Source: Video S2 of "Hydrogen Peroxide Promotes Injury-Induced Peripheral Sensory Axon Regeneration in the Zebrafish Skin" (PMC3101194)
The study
The authors cut touch-sensing (Rohon-Beard, RB) axons in the skin of living, anaesthetised zebrafish larvae with a two-photon laser, with or without injury to the surrounding skin, and film what the axons do afterwards.

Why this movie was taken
It is the axotomy-only condition. A branch of an RB peripheral axon in the caudal fin was cut by laser, and the fin was not amputated. The axon is labelled with GFP (shown white on dark); the skin is not labelled. One panel; it opens with a title card reading "RB axon growth in axotomized larva between 78-90hpf" (hours post-fertilization). Confocal stacks (3 µm steps, 20× objective) were taken every 30 min for 12 h at 28.5°C and shown as maximum projections. Red marks drawn on the images appear to be hand tracings of the positions of axon tips over time, not a fluorescent signal. No scale bar or running clock is visible in the frames supplied, and the cut site is not marked in them.

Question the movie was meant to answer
How do the branches and tips of the axon behave in the hours after the cut, and where do they go?

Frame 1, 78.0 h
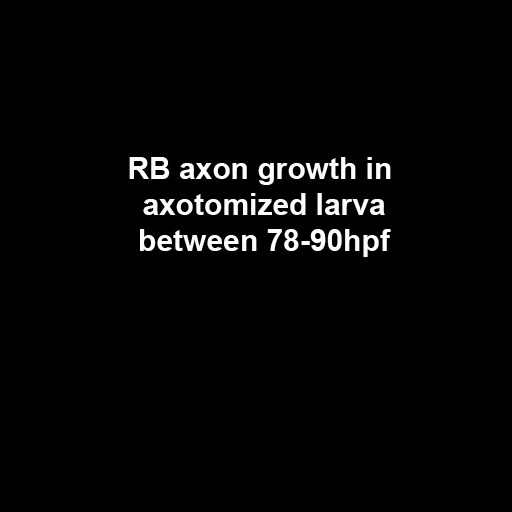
Rohon-Beard neurons are the touch sensors of the larval zebrafish. Their cell bodies lie in the dorsal spinal cord, where central axons relay touch to the swimming circuits, while each peripheral axon leaves the cord and branches as free endings within the skin. The fin fold that these branches reach is a thin, two-layered epidermis on each side of a sparse mesenchyme. In earlier work, arbors grew rapidly over roughly the first day or two and spaced themselves partly by mutual repulsion, so by 78 hpf an arbor is largely established.

Cutting a branch separates its distal piece from the cell body. Such pieces usually persist briefly, then fragment by Wallerian degeneration, while the attached stump may retract, stall or regrow. Regrowth depends on the neuron's intrinsic capacity and on the skin, which can be inhibitory or permissive. Here the axon is cut but the fin is not amputated, so the movie asks what axon injury alone provokes, without a large skin wound supplying signals.

This frame is only the title card, giving the window as 78–90 hpf; no axon is visible, so the state of the stump, the severed piece and the neighbouring branches cannot yet be judged.

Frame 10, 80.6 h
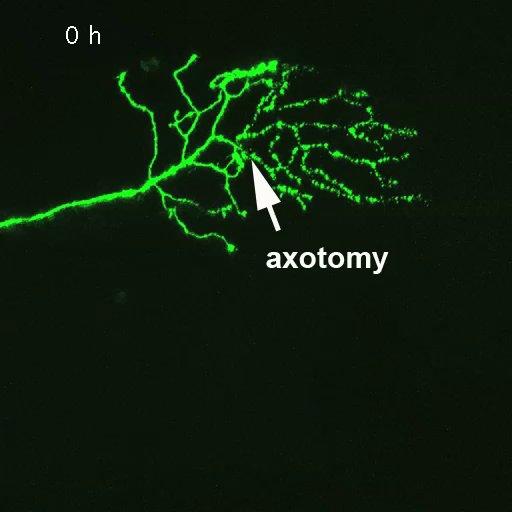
The severed part of the arbor is already degenerating, while the part still connected to the cell body remains intact. Beyond the marked cut, the branches have broken into rows of GFP-filled beads that still trace their former paths, whereas the parent axon and most proximal branches are smooth and continuous. The clock reads 0 h, so this is the start of filming (about 78 hpf). In other work, severed RB axons pause for an hour or more before fragmenting, so the cut was probably made some time earlier.

Breakdown across the whole distal arbor fits Wallerian degeneration better than local laser damage. In other neurons, losing the supply of the short-lived survival factor NMNAT2 activates SARM1, which depletes NAD⁺ and leads to calcium-driven cytoskeletal collapse.

Several surviving branches end in swellings, and one upper branch is thick and club-ended. These could be growth cones, stalled tips or retraction bulbs; a single time point cannot show whether any is regrowing.

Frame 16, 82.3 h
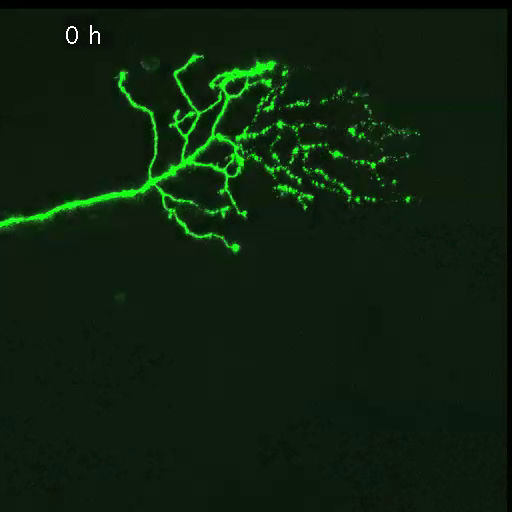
The severed arbor has moved from fragmentation into debris loss. Its beads are fewer and more widely spaced: its fluorescent area falls by about a quarter overall and by nearly half in the outermost branches, while the parent axon and attached branches remain intact and at least as bright. That contrast argues against photobleaching or general dimming. Fragments may be shrinking, leaking GFP or being engulfed. In other zebrafish work, larval skin epithelial cells engulf nearly all such touch-axon debris [PMC10110399], so they are the probable clearers, though they are unlabelled here. The clock still reads 0 h, so this probably reflects about one 30-min step, not the longer interval in the labels.

The attached arbor shows no die-back and has begun to sprout. A small bud now stands out from the side of the lower-middle branch, where there was only a slight swelling. The club-ended lower tip has edged outward and one upper tip extends slightly sideways, hinting at motile growth cones, but these shifts are small and need later frames. No new process has clearly crossed the cut into the emptying territory. The lower branch that looked interrupted is now bridged by a very faint strand to its swollen end, suggesting a thin or out-of-focus neck rather than a break.

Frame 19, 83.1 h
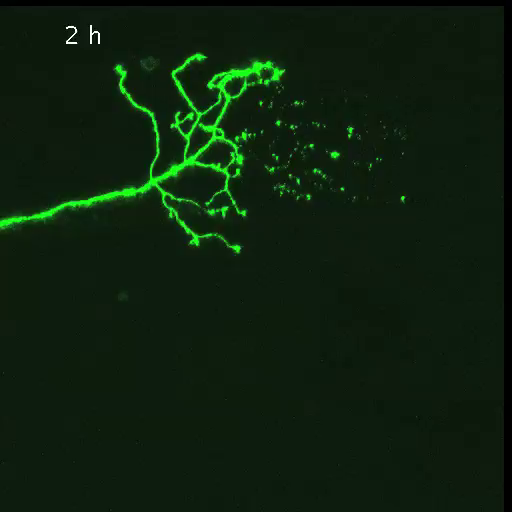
The attached axon is now sprouting while the severed arbor is cleared. Over about 1.5 h by the clock, a stub near the cut has lengthened, curled and crossed its parent branch, heading back toward the trunk. A side branch has grown from the lower-middle branch toward its sister, and the lowest branch has budded a new, swollen tip from its shaft. The thick upper branch has pushed out a looped, spiky end toward the emptied skin, but the lowest club-ended tip has barely moved.

So growth comes largely from shafts as well as tips, probably through local actin protrusion followed by microtubule entry. It points in several directions, arguing against a strong pull into the vacated territory. Whether the cut triggered it or it is ordinary arbor remodelling cannot be told without an uncut control.

Beyond the cut, continuous bead rows have been reduced to scattered clumps, consistent with progressive engulfment and digestion, and no regrowing axon has entered that area's interior.

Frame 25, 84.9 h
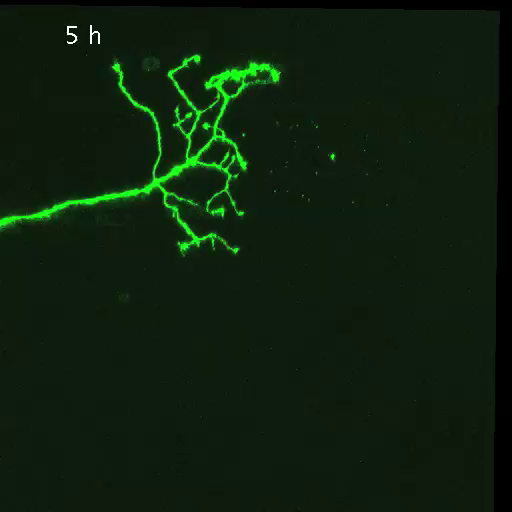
Clearance of the severed arbor is now nearly complete, yet the attached axon has not moved into the emptied skin. Over roughly 3 h by the clock, most fragments disappear during the first two, leaving faint specks and one bright clump that stays put. The attached axon keeps its brightness, so this is real loss of debris, probably through engulfment and digestion by skin cells, with GFP quenched in acidic phagosomes. The fixed clump may be a larger fragment awaiting digestion.

The attached arbor is active but makes little net advance. The lowest branch extends its new swollen tip back toward the trunk and sprouts short shaft twigs, while fine twigs change shape near the cut. The curling side branch of the lower-middle branch grows until it reaches the swollen end of the thin lower branch. The looped upper end and most other tips hold position. Debris is therefore unlikely to be the main barrier; inhibitory skin cues or limited intrinsic growth remain possible. The dim stretch before the thin lower branch's swollen end is still there, sometimes bridged by a faint strand. The end stays bright and does not bead, which favours a thin or deeper neck over breakage.

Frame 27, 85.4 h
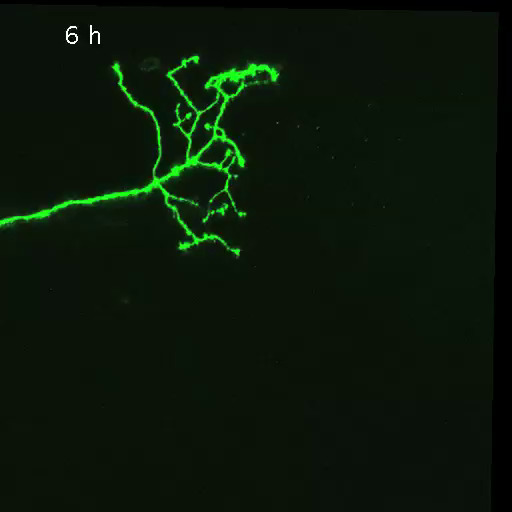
The skin has almost finished clearing the severed arbor, while the attached axon is reshaping fine twigs rather than advancing. Over about an hour by the clock, the stationary bright clump first shrinks and then disappears, and the remaining specks thin out. This fits the earlier guess that it was a larger fragment awaiting digestion. The background also darkens, which may hide the faintest debris, but the attached axon stays bright.

Within the attached arbor, small twigs on the lowest branch withdraw, and one twig near the cut gains a swollen tip. The curling side branch pushes its tip past the swollen end of the thin lower branch, so the two overlap. That swollen end thins into a beaded process and sends an extension toward the lower-middle branch. An end that can still extend is more likely attached through a thin neck than already severed; without wider breakdown, renewed Wallerian degeneration is unlikely. The main tips, including the looped upper end, barely move. Twig turnover shows the cytoskeleton is still dynamic, so limited net extension or local skin inhibition explains the stall better than a dormant axon.

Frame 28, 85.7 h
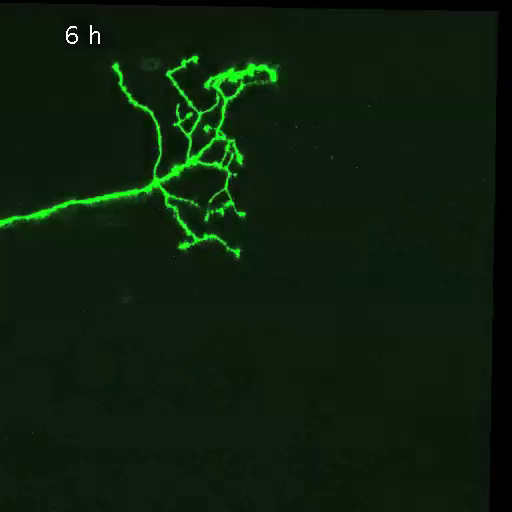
The attached axon is still remodelling within its own territory, and two of its fine processes have grown toward sister branches rather than into the emptied skin. Both frames read 6 h, so this is probably one 30-min step. Near the cut, the twig that had gained a swollen tip lengthens to meet the neighbouring curved branch, whose shaft thins and becomes angular there while its end draws back slightly. Lower down, the beaded end of the thin lower branch extends until it appears to join the shaft of the lower-middle branch. This growth supports the idea that the end is alive and fed through a thin neck, and the curling side branch still overlaps its base.

In earlier work, branches of touch neurons repel on contact [PMC2805760], so these twigs may soon withdraw; a maximum projection cannot separate true contact from crossing at different depths. The main tips, including the looped upper end, hold position. Beyond the cut almost nothing remains, even with the brighter background, so clearance is real, yet no process has entered.

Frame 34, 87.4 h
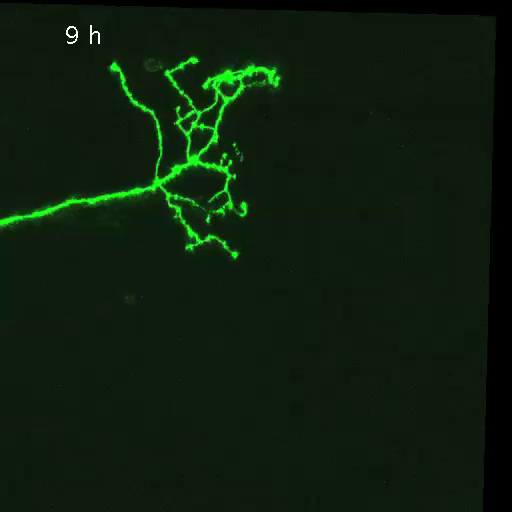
The attached arbor has lost a small piece of itself. The curved branch near the cut, seen thinning earlier, comes apart within the first 30-min step, at the place where the twig had met it. Its outer piece stays in place for over an hour, breaks into a row of beads by about 8.5 h, and has lost roughly 85% of its signal by the end of this interval. The stump on the parent side shortens into the upper branch. The outer piece failing in place suggests local severing followed by Wallerian-like breakdown; the thinning I read as a contact response may have been its prelude. The trigger is unknown: pruning, mechanical strain and delayed laser damage all remain possible.

Beside the lost piece, the twigs draw back to short stubs. The tip of the curling side branch also loses its visible link to its shaft. The lowest branch's trunkward sprout begins to withdraw. Elsewhere, the curled twig extends back to a neighbouring branch, and the strand joining the thin lower branch to its end becomes visible. These apparent meetings last, so repulsion is either weak here or the processes cross at different depths. One lower tip curls into a swollen hook, but the main tips hold and none enters the cleared skin. Growth is still largely internal remodelling, not reinnervation.

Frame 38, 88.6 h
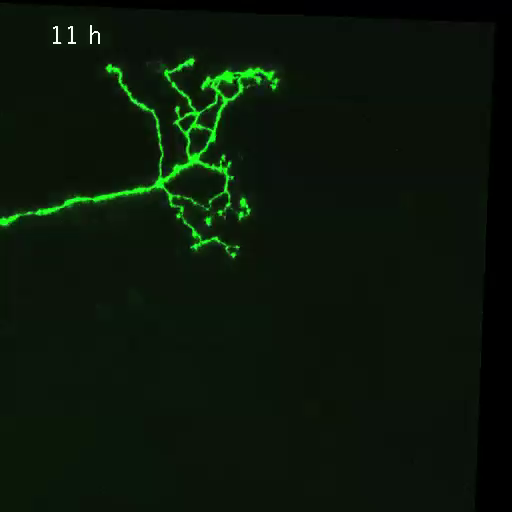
A second attached ending is now becoming swollen and beaded, while another sprout is taken back. The hooked lower tip swells over the first hour or so by the clock; then its neck thins almost to nothing within about one 30-min step and the end rounds up into bright beads. A faint strand still runs to it, so it is failing or constricting rather than clearly lost. Nearby, the cut-off tip of the curling side branch rounds into a single bead, and the bridge from the thin lower branch's end shrinks to a knob on the lower-middle branch. Swelling before the thinning could reflect blocked transport or failing ion control, but pruning, strain and delayed laser damage all remain possible. The parent shafts survive, so the change stays compartmentalised.

Beads from the first lost piece disappear, probably as skin cells digest them. The lowest branch's trunkward sprout withdraws until little more than its base remains, though the outer tip of the same branch puts out a new fork. The shortened side branch now reaches the thin lower branch. The upper tips hold, and the cleared skin remains uninnervated by this axon.

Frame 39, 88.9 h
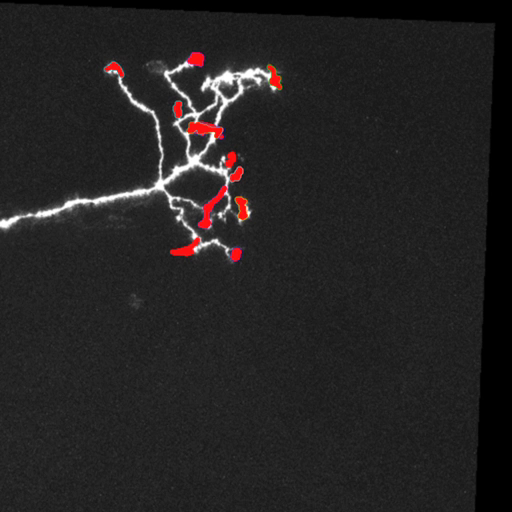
The attached arbor shows no clear new growth or loss here: this appears to be a summary view of nearly the same state, with the higher display contrast making the branches look thicker. That contrast also brings out the faint strand joining the hooked lower tip to its shaft, so this ending is swollen and beaded but not yet clearly detached. The hand tracings support the earlier reading that the axon explored locally. Most tips, including the looped upper end, moved only within small patches. The longest tracks belong to the curling side branch, a twig bridging two upper branches, and the lowest branch's trunkward sprout. None crosses the emptied skin.

The lowest sprout's track runs well beyond its present end, because it advanced for the first several hours and then withdrew almost to its base. Other tracks cover ends later broken or cut off, showing that early growth was not always kept.

Twigs can therefore extend, but the extension is not sustained or directed into the vacated territory. Inhibitory skin or limited intrinsic regrowth could explain this. In trigeminal touch axons cut at the same age, most started new growth but avoided their former territory [PMC2805760], which makes local inhibition plausible here; an uncut control would show how much is ordinary remodelling.

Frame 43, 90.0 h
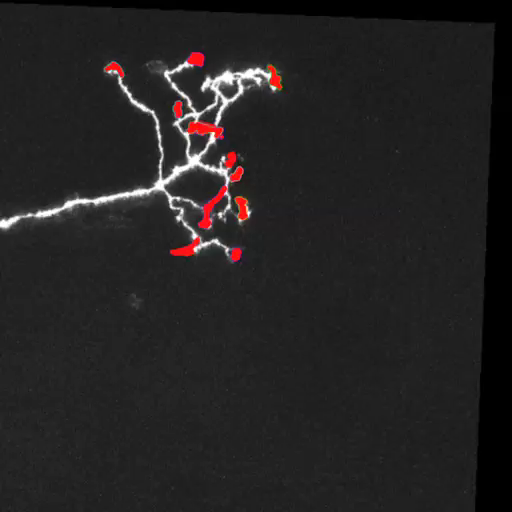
The axon shows no new growth, retraction or breakdown here: every branch, tip and tracing matches the previous frame, and the smoother background is only compression. This is probably the same summary image held on screen, so it should not be read as another hour of stability.

It does leave the end state clear. By the end of filming, the parent axon and its main branches survive, the severed arbor is gone, and the tracings stay clustered around the remaining branches, with none running into the emptied skin. Axotomy alone therefore left this neuron able to extend and lose twigs locally, but was not followed by sustained regrowth into its former territory within 12 h. Inhibitory skin or limited intrinsic growth remain the likely explanations, and one axon cannot decide between them. If axons in injured skin grew further, that would point toward the skin as the limiting factor.

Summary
Rohon-Beard neurons sense touch through free axon endings branched within the skin. Once cut, the distal arbor loses supply from the cell body and degenerates, while the attached part can survive and remodel.

At clock 0 h (about 78 hpf) the severed branches were already beaded, a Wallerian-like pattern. About a fifth of their fluorescent area remained at 2 h, only specks at 5 h, and almost nothing by 6.5 h. Skin cells probably engulfed them, as known from larval zebrafish [PMC10110399], but no phagocyte is labelled here.

The parent axon and main branches persisted. From the first half hour the attached arbor sprouted from shafts and tips. Twigs then extended and withdrew, with little net advance. Between 6.5 and 7 h a curved branch near the cut came apart; its outer piece beaded by 8.5 h and was gone by 11.5 h. A lower tip swelled and beaded by 11 h but kept a faint strand to its shaft. Local remodelling thus continued without reinnervation of the vacated skin.

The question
Most tips stayed near their starting points. The exceptions were short: a curling side branch, a twig bridging two upper branches, and the lowest branch's trunkward sprout, which advanced until about 5.5 h and then withdrew almost to its base. These ran sideways, toward sister branches or back toward the trunk. None entered the interior of the emptied skin.

The movie answers this clearly for this axon over about 12 h: consecutive frames show the changing branches, and the final tracings show confined paths. It answers only partly for axotomy in general, because it shows one axon and by itself cannot separate inhibitory skin from limited intrinsic growth. Companion movies, one larva each, help. In the uninjured fin, tips also move over short tracks, so some of this may be ordinary remodelling. In the amputated fin, axons grow far into cleared skin, and with added hydrogen peroxide a cut stump sends out long new branches. RB axons of this age can therefore regrow, and a missing permissive signal or local inhibition fits better than an inability to grow. Trigeminal touch axons cut at 78 hpf likewise started new growth but avoided their former territory [PMC2805760].

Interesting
1. An attached branch broke down locally hours after the cut, and a second ending began to bead at about 10.5–11 h. This could be compartmentalised pruning, mechanical strain or delayed laser damage. Some cut trigeminal axons that re-entered former territory also degenerated locally [PMC2805760]. I am sure of the first loss, less so of the second, and unsure of the cause. Calcium imaging, sham-irradiated controls, and Sarm1 loss could separate these.

2. Debris was almost gone by 5–6 h, yet no axon followed. Debris is therefore unlikely to be the main barrier, though residual inhibitory signals could remain. I am moderately confident. Delaying degeneration or blocking engulfment, with skin cells and macrophages labelled, would test whether clearance affects regrowth.

3. Twigs reached toward sister branches, and the outcomes differed: one meeting preceded a break in the branch it touched, whereas the upper bridge formed at about 8.5 h and was still present at 11.5 h. Self-repulsion may be weakened after injury, or the processes may cross at different depths. My confidence is low, because projections hide depth. High-resolution stacks of cut and uncut arbors, with membrane labels, would show whether they truly touch.

